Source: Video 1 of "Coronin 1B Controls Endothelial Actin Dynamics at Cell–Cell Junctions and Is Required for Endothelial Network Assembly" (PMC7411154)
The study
The authors ask what the actin-binding protein coronin 1B (Coro1B) does in cultured endothelial cells, where it is located, and whether it has a role at cell-cell junctions. They are interested in classical lamellipodia and in JAIL (junction-associated intermittent lamellipodia), small actin-driven protrusions at cell-cell junctions.

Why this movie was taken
To follow Coro1B and actin together in living cells. Human umbilical vein endothelial cells (HUVECs) in a subconfluent monolayer, with no drug or knockdown mentioned, express Coro1B-GFP (green) and Lifeact-mCherry (red, F-actin). Spinning-disk confocal, 63x objective, 37°C. Four panels, left to right: Coro1B-GFP, Lifeact-mCherry, merge with cells labelled 1 to 4, and a colour-coded colocalization map with a colour scale. The printed clock runs from 00:00 to 23:00 min over 70 frames, so about 20 s per frame. A scale bar is drawn in the merge; its length is not stated for the movie (probably 10 µm, from the related figure).

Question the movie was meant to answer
Where are Coro1B and F-actin in these cells, and how do their distributions change over time relative to each other and to the cell edges and contacts?

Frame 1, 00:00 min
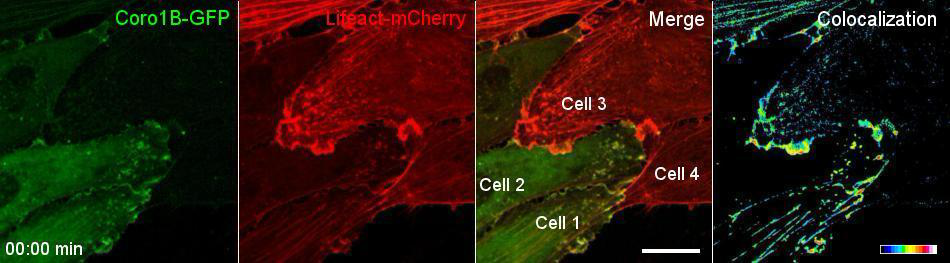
These endothelial cells are holding a loose monolayer together while keeping parts of their edges rich in dynamic-looking actin. HUVECs normally line veins as a sheet joined by VE-cadherin junctions. Stress fibres put tension on these contacts, while Arp2/3 builds branched actin that pushes out lamellipodia at free edges and JAIL at junctions. In other work, coronin 1B takes Arp2/3 branches apart by making Arp2/3 dissociate, and coronins help cofilin depolymerize actin [PMC3648575]; coronin 1B probably also brings in slingshot, the phosphatase that activates cofilin. The movie asks whether Coro1B follows this branched actin as edges and contacts change.

Expression is mosaic: cells 1 and 2 carry much Coro1B-GFP, cell 3 little, though its Lifeact signal is strong. Coro1B is largely diffuse in the cytoplasm, with puncta and rims near the tips of cells 1 and 2. Cell 3 has long stress fibres and a dense, scalloped actin band where it meets cell 2, and another actin loop sits at the tip of cell 2, near cells 3 and 4. Colocalization is highest along these edges and is weaker on the fibres of cell 1. The bands are probably lamellipodia or JAIL, but one frame cannot show whether they are advancing. Gaps beside the contacts confirm that the monolayer is incomplete.

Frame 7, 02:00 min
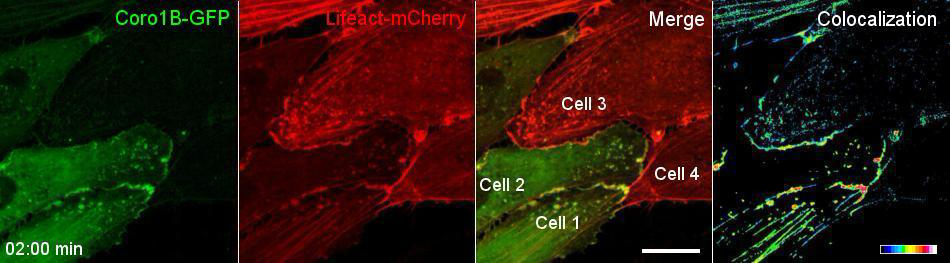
Cells 2 and 3 take down the thick actin structures at their contact while Coro1B and actin build up at another. The scalloped band of cell 3 and the actin loop at the tip of cell 2 shrink within about 20-40 s, leaving a thin rim where cell 3 meets cell 2. Such quick loss fits short-lived branched-actin protrusions, lamellipodia or JAIL, better than stable contractile bundles, and Arp2/3 debranching with cofilin severing probably drives it. Colocalization narrows with the actin, so Coro1B does not stay behind as a broad patch. Because cell 3 makes little Coro1B-GFP, some of that overlap may come from the adjoining edge of cell 2.

Between 01:40 and 02:00, Coro1B sharpens along the border of cells 1 and 2, and colocalization peaks where they meet cell 4. This is probably new branched actin at the junction, though overlapping or ruffling membranes could contribute. The stress fibres of cell 1 persist throughout, so the fast turnover is concentrated at the edges.

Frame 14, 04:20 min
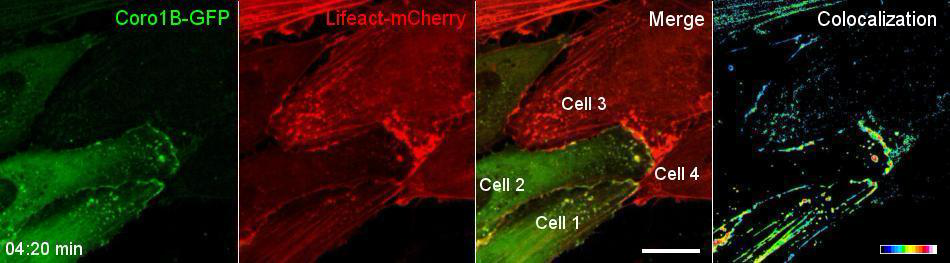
Cell 3 probably builds a new actin protrusion where it meets cell 4 and the tip of cell 2, shifting the main site of assembly away from the cell 1/2 contact. Lifeact is already thickening along the cell 3/4 border by 02:20. Around 03:00 a perforated actin network appears at the three-cell corner, and by 04:20 it has broadened into a dense wedge covering most of the small gaps there. Spread over one to two minutes beside an intercellular gap, this fits a JAIL driven by Arp2/3, which in other endothelial work closes gaps and adds VE-cadherin to the contact [PMC7815704]; cadherin is not imaged here, and cell 4 may contribute.

Coro1B sharpens along the adjoining tip of cell 2, where colocalization rises as it weakens at the cell 1/2/4 meeting point. Only faint Coro1B-GFP marks the wedge itself, and away from cell 2 it is no stronger relative to Lifeact than in the body and fibres of cell 3, so it may be bleed-through; low expression in cells 3 and 4 means endogenous Coro1B cannot be excluded. Cell 1's stress fibres persist, and their aligned colocalization shows that overlap is not confined to protrusions.

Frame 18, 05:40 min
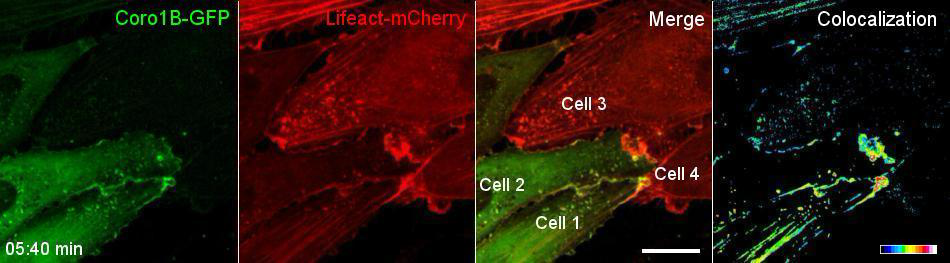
Cell 3 probably dismantles most of the dense actin in the protrusion it had just built, as expected of an intermittent structure like a JAIL. From 04:40 to 05:20 the actin arm along the cell 3/4 border disappears. Only small, dim patches reopen there, and faint Lifeact still spans most of the corner, so the dense network was transient while a thin sheet of cell 3 probably stayed spread. The arm against cell 2 lasts longer, shifts onto that cell's tip and by 05:40 has condensed into a ragged clump. Coro1B overlaps it strongly, which fits a branched network folding or collapsing during disassembly; overlap of cell 3's actin with cell 2's Coro1B could also contribute.

Assembly meanwhile resumes where cells 1 and 2 meet cell 4: Coro1B and actin brighten together from about 05:00, making this a colocalization peak again. Cell 4 also pushes a rounded, actin-rimmed protrusion from its free edge, growing steadily from a small bump, either a small lamellipodium or a bleb gaining cortex. Its lack of visible Coro1B-GFP probably reflects cell 4's low expression.

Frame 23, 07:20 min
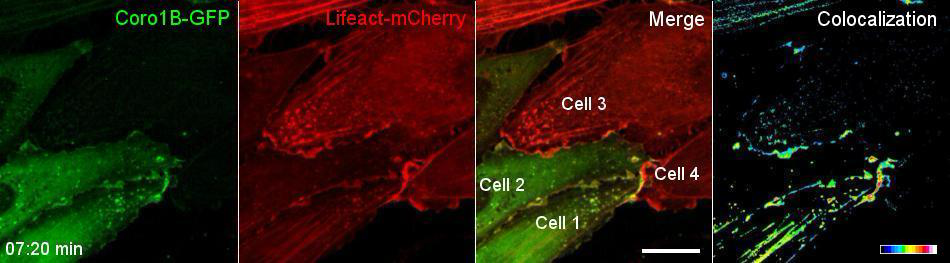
The clump on the tip of cell 2 finishes coming apart while Coro1B and actin extend the structure facing cell 4. Overlap opens into a ring by 06:00-06:20 and breaks into fragments by 06:40. Loss of the middle first fits a network being debranched and severed from inside, though a ruffle folding over and closing could look similar. Coro1B and actin disappear together here, so Coro1B does not outlast the network as a broad patch. The compact Coro1B-actin spot left in view was at cell 2's tip before the clump formed, so it is a separate, longer-lived structure, perhaps an adhesion-linked or endocytic actin focus.

At the same time, the focus where cells 1 and 2 meet cell 4 lengthens into a curved, strongly overlapping band by 07:20, probably continued Arp2/3-driven assembly along the contact. The overlap along the cell 1/2 border becomes discontinuous, with short-lived bright patches, so assembly there is local. By 07:20 a new small patch thickens on the cell 2/3 border, possibly the start of another JAIL. Cell 4's rounded protrusion has flattened into a broader actin-rimmed edge.

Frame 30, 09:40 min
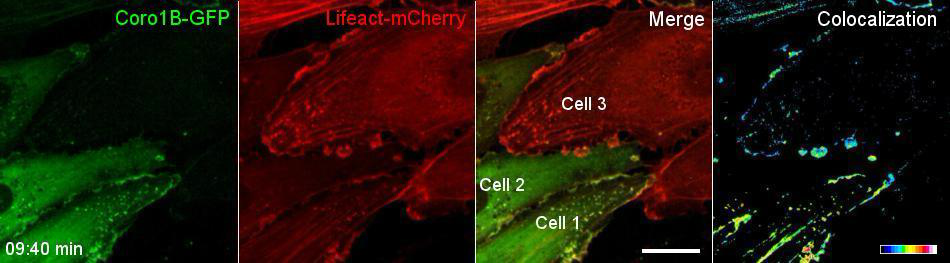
Cell 2 pulls its tip back from cell 4, opening a gap where the cells had met. Cell-free space appears there at about 07:40-08:20 and is wide by 09:40, crossed by thin Lifeact strands toward cell 4. These are probably tethers or retraction fibres; contraction is a likely cause but is not measured. The Coro1B-actin band facing cell 4 thins from 07:40 to a narrow line along cell 1's tip by 08:40, so assembly there has probably fallen below disassembly. Cell 4 spreads a broad actin-rimmed lamellipodium from its free edge, largest at 08:40-09:00, then draws part of it back.

A full small cycle runs on the cell 1/2 border. A segment thickens by 08:20, bulges into a loop over cell 2 at 09:00, is a weak arc by 09:20 and has gone by 09:40, when a thin segment lies nearer the tip. This is probably a brief JAIL, with Coro1B present in both its growth and its loss; a ruffle could look similar.

Cell 3's border with cell 2 reorganises into rounded, actin-rimmed lobes by 09:20-09:40. They may be small lamellipodia or blebs gaining cortex, and their moderate overlap may partly be cell 2's Coro1B beneath them.

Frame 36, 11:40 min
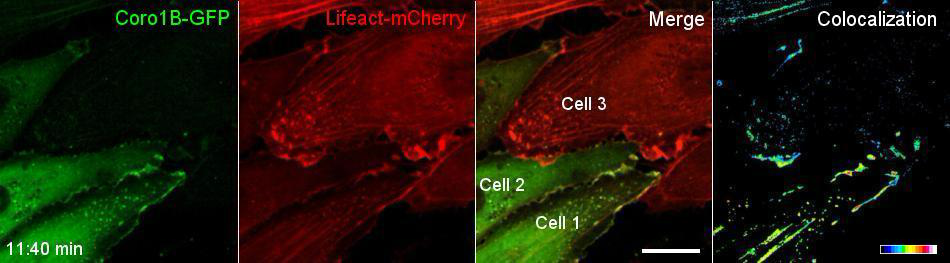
Cell 3 starts building dense actin toward the open gap beside cell 2's tip, while cells 1 and 2 complete another assembly-disassembly cycle at their junction. A short actin bar forms on cell 3's gap-facing edge at 10:20, thickens and is joined by a second arm next to cell 4. The gap stays near its full size until 11:00 and has shrunk to under half by 11:40, so this protrusion is closing it, as Arp2/3-driven JAIL close gaps in other endothelial work [PMC7815704]. Thin actin strands still bridge from cell 2's tip to cell 4.

Away from the tips, Coro1B and actin thicken together by 10:00 into the strongest overlap on the cell 1/2 border. The band widens unevenly at 10:20, fragments by 10:40-11:00 and is almost gone by 11:20, about as long as the previous cycle, again probably Arp2/3 assembly overtaken by debranching and severing. Overlap then strengthens nearer cell 2's tip, so activity moves along the junction.

Cell 3 loses its rounded lobes by 10:40, then thickens the same border into an actin crescent bulging over cell 2 by 11:40, probably a new JAIL or lamellipodium. The actin puncta behind its leading corner, present from the start, remain, with only weak Coro1B-GFP overlap.

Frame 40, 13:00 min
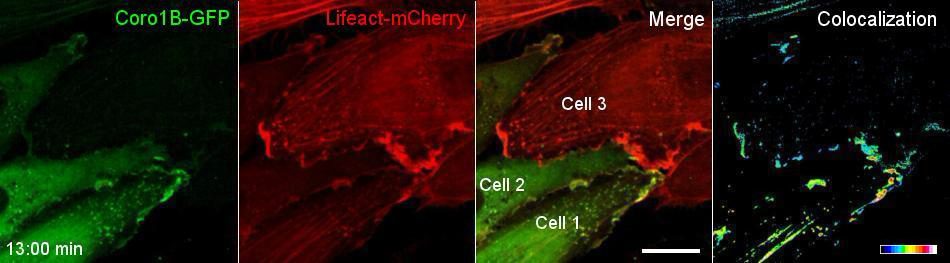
Cell 3 closes most of the gap between cells 2 and 4 by pushing a broad protrusion across it, with actin concentrated at its advancing rim. Separate actin clumps join by 12:00-12:20 into a V-shaped band reaching the cell 1/4 border. By 12:00 the cell-free space has fallen to about a fifth of its 11:00 size and by 13:00 only a slit beside cell 2's tip remains, as the band becomes ragged and perforated. Rapid sealing of a gap by one neighbour is strong evidence for a JAIL-like, probably Arp2/3-driven protrusion. Faint Coro1B-GFP traces the rim, but it is no brighter relative to Lifeact than in cell 3's body or a neighbour's stress fibres, so bleed-through is enough to explain it and recruitment of Coro1B here is not shown.

Cell 1's tip also gains Coro1B and actin as it moves forward along cell 4, making this contact the overlap peak from about 12:20. The cell 1/2 border loses its long overlapping segment, then forms one compact patch by 13:00. Cell 3 dismantles its crescent over cell 2 and, from 12:40, builds a new actin band on its outer edge. Cell 1's stress fibres remain.

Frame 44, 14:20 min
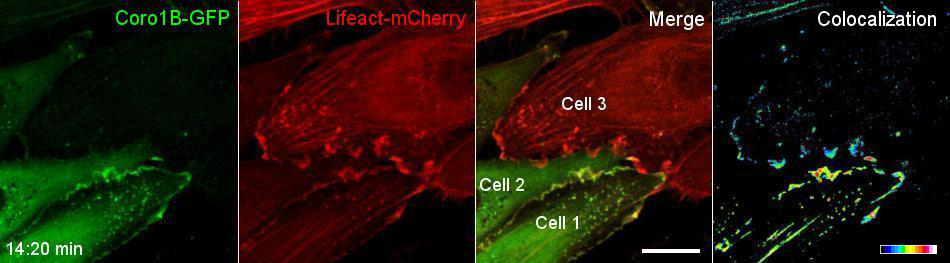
Cells 1 and 2 spread actin assembly along their shared junction while cell 3 takes down the dense actin rim of its protrusion but leaves the gap covered. The compact Coro1B-actin patch persists through 13:40, then gains a thin tail by 14:00; by 14:20 an undulating, nearly continuous line of Coro1B and actin runs along much of the border, with strongest overlap at the original patch. Branched assembly has probably spread to neighbouring junction segments, as in adjoining JAIL, though ruffling could contribute. This patch outlasts the earlier brief cycles here.

Cell 3's V-shaped band shrinks and breaks up from 13:40, yet dim Lifeact continues to fill the area between cells 2 and 4. The branched network was transient, while the membrane it carried forward has probably stayed as a thin overlapping sheet. Small actin lobes form along cell 3's border with cell 2 by 14:20.

Cell 1's contact with cell 4 thins, while a small protrusion forms from 13:20 farther back on cell 1's free edge. Coro1B and Lifeact rise there together, with the strongest overlap once it is compact at 14:20. Cell 1's Coro1B puncta also overlap with Lifeact, and might be actin-associated vesicles.

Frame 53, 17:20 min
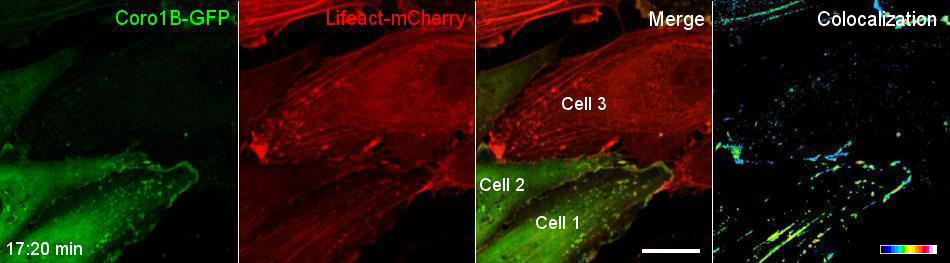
The endothelial cells run several protrusive structures through assembly and loss at different edges, with Coro1B present in both phases. At the cell 1/2 junction, the strong Coro1B-actin patch opens into a loop over cell 2 by 14:40, fragments by 15:20 and leaves mainly a thin, discontinuous line. The same patch-to-loop sequence as at 09:00 again suggests Arp2/3 networks dismantled from inside, or a closing ruffle.

Cell 3's small lobes over cell 2 enlarge into two broad actin patches by 15:40, which last to about 16:20 and collapse to narrow streaks by 17:20, probably another JAIL-like cycle. Their moderate overlap may still include cell 2's Coro1B. Cell 3's thin sheet still covers most of the former gap, but from about 16:20 small holes open beside cell 2's tip and next to cell 4. Thin strands cross the hole at cell 2's tip, so cell 2 is probably withdrawing while still tethered.

Cell 1's outer edge extends its protrusive activity along a scalloped Coro1B-actin band by 15:20, concentrates it in a compact patch at 16:40, and largely loses it by 17:20, while Coro1B still rims its tip. Cell 3 meanwhile gathers a dense actin clump at its leading corner, which is advancing beside an unlabelled neighbour. Cell 1's stress fibres persist with their aligned overlap.

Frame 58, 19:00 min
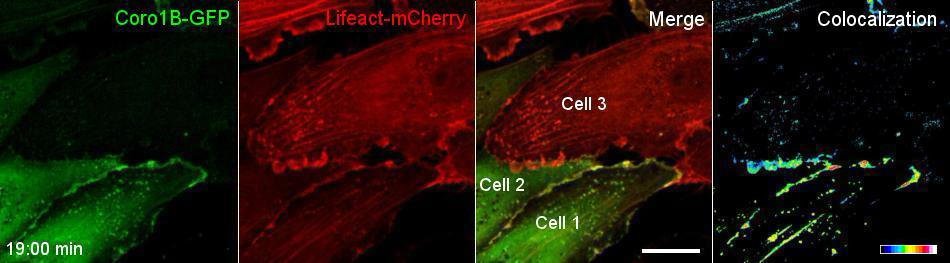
Cell 2's tip comes away from the sheet of cell 3, and a hole opens between cells 2, 3 and 1. The strands beside the tip part from 18:00, and cell-free space nearly triples by 19:00, this time without an actin-rich protrusion across it. Loss of anchorage at a tethered tip under tension would explain this, but neither tension nor cadherin is imaged. A compact Coro1B-actin spot that had marked cell 2's tip lies in the opening and by 18:20-19:00 sits on the edge of cell 1, which may have reached it as cell 2 withdrew.

Cell 3 redistributes actin from its leading corner onto its border with cell 2, probably starting another JAIL or lamellipodium. The dense clump spreads along the corner by 17:40, small scallops appear along the border from 18:00, and by 19:00 they are a row of actin lobes over cell 2. Overlap grows with the lobes, but cell 2's Coro1B underneath could supply much of it.

Cells 1 and 2 restart assembly at their junction: a thin Coro1B-actin line appears by 18:40 and thickens by 19:00. Cell 1's tip, weaker around 18:00-18:20, regains Coro1B and actin together. Because these cells express Coro1B-GFP strongly, these sites are better evidence that it accompanies renewed assembly.

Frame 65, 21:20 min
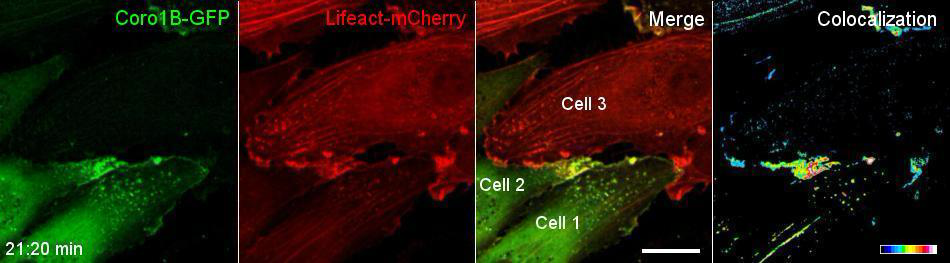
Cells 1 and 2 complete a brief assembly cycle at their junction as a much larger Coro1B-actin network builds at the tip of cell 2, beside cells 1 and 3. Coro1B and actin thicken along the cell 1/2 border to a peak at 19:40, fragment by 20:00 and are nearly gone by 20:40. Cell 3's lobes shrink meanwhile, and actin gathers toward the tip of cell 2, spreading into a perforated patch by 20:00 and a dense one by 20:40, with the strongest overlap here. This is probably a JAIL or ruffle built by Arp2/3. Coro1B-GFP stands well above cell 2's diffuse signal, so real recruitment is more likely than cytoplasm lying underneath, though membrane folding could add to it. The patch becomes more compact but persists at 21:20.

Cell 1's Coro1B puncta beside it transiently grow and gain Lifeact at 20:40, possibly actin-coated endocytic vesicles. Cell 1's tip loses overlap, while adjoining cell 4 gathers dense actin with little Coro1B-GFP, consistent with low expression.

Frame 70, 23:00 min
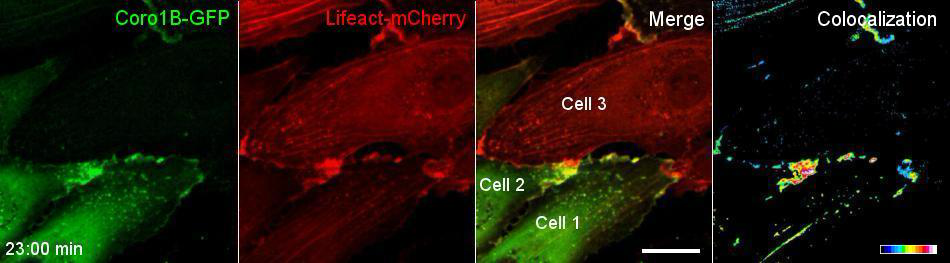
Cells 1 and 2 hold a Coro1B-actin network at the tip of cell 2 while cell 3 clears most of its actin from the rest of the cell 2/3 border. The overlap arm along that border breaks up by 22:40. The patch itself shrinks by about a quarter in area from 21:20 but stays dense and strongly colocalized. Having lasted about three minutes since 20:00, it outlives the brief junctional cycles, probably because Arp2/3 assembly still nearly balances debranching and severing, or because a withdrawing tip compacts its actin. From about 22:00 cell 1's edge facing the gap gains small Coro1B-actin thickenings, but the gap stays open. Where cells 1 and 4 meet, overlap peaks at 22:20 and then weakens as cell 4's actin compacts.

At cell 3's opposite border, a small actin-rimmed bump appears by 22:00, swells into a loop by 22:20 and thickens into a folded band by 22:40, either a ruffling lamellipodium or a bleb gaining cortex. Overlap rises there only once the bump lies against a neighbour whose edge is rich in Coro1B, so the neighbour probably supplies much of it. Only a few of cell 1's stress fibres still show aligned overlap, partly because Lifeact contrast there has declined; Coro1B-actin association still spans fibres and short-lived edge structures.

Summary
Endothelial cells in an incomplete monolayer keep remodelling their contacts with small actin protrusions, probably through Arp2/3 assembly followed by debranching and severing, while the cells themselves shift. Cell 3 lost its first actin band by 02:00 and built a dense wedge at the three-cell corner (about 03:00-04:40). Cell 2's tip then pulled back and a gap opened there from about 08:00. Cell 3 closed it with an actin-rimmed, JAIL-like protrusion, mostly between 11:00 and 12:00. The dense rim was dismantled from 13:40, but a thin sheet kept most of the gap covered until a hole opened beside cell 2's tip after 18:00, and this stayed open to 23:00. Along the cell 1/2 junction, Coro1B and actin rose and fell together in cycles of about one to two minutes (08:20-09:40, 10:00-11:20, 18:40-20:40), with a longer one at 13:00-15:20. From 20:00 a dense Coro1B-actin network formed at cell 2's tip and lasted to the end. Over the movie, cell 2's tip withdrew by most of a scale-bar length, cell 1's tip advanced by somewhat less, and cell 3's leading corner advanced by about half of one.

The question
Partly answered. Coro1B is diffuse in the cytoplasm, in puncta, and enriched with F-actin at tips and junctions; weaker, aligned overlap follows cell 1's stress fibres (00:00, 05:40, 17:20) and becomes sparser, partly as Lifeact contrast there declines. At edges, Coro1B rises and falls with actin, best shown at the cell 1/2 border, where the two signals match best with no delay at 20 s sampling, and at cell 2's tip (20:40-23:00). Colocalization therefore moves between sites and is present during growth and loss. A lead or lag shorter than 20 s remains open, as does whether Coro1B is needed. Cells 3 and 4 do not inform on recruitment: their faint Coro1B-GFP simply scales with Lifeact, as bleed-through would, and overlap at cell 3's border can come from cell 2. Without VE-cadherin or Arp2/3 labels, calling these structures JAIL remains probable.

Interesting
1. Junctional patches can open into loops before fragmenting (09:00, 14:40). Networks may be dismantled from inside, or ruffles may close. Loop formation is fairly certain, its cause is not. Fast volumetric imaging with a membrane marker and cofilin or Arp2/3 would separate these.

2. The first gap at cell 2's withdrawing tip was sealed within about a minute by cell 3, whereas the later hole stayed open beside a strong Coro1B-actin network (12:00 against 23:00). The difference is clear, its cause is a guess: perhaps cell 3 no longer built a protrusion there, or tension was higher. Labelled VE-cadherin, Rac or Arp2/3 inhibition, myosin inhibition and Coro1B knockdown with rescue would test it.

3. One compact Coro1B-actin spot at cell 2's tip can be followed for the whole movie. It stays near its place as cell 2 withdraws, lies among strands in the opening at 17:20-18:00, and is then on cell 1's edge, where it brightens. It might be an adhesion-linked actin focus or a tether remnant taken over by cell 1. Its persistence is fairly certain, its identity is not. Paxillin, VE-cadherin and clathrin markers with z-stacks would help.

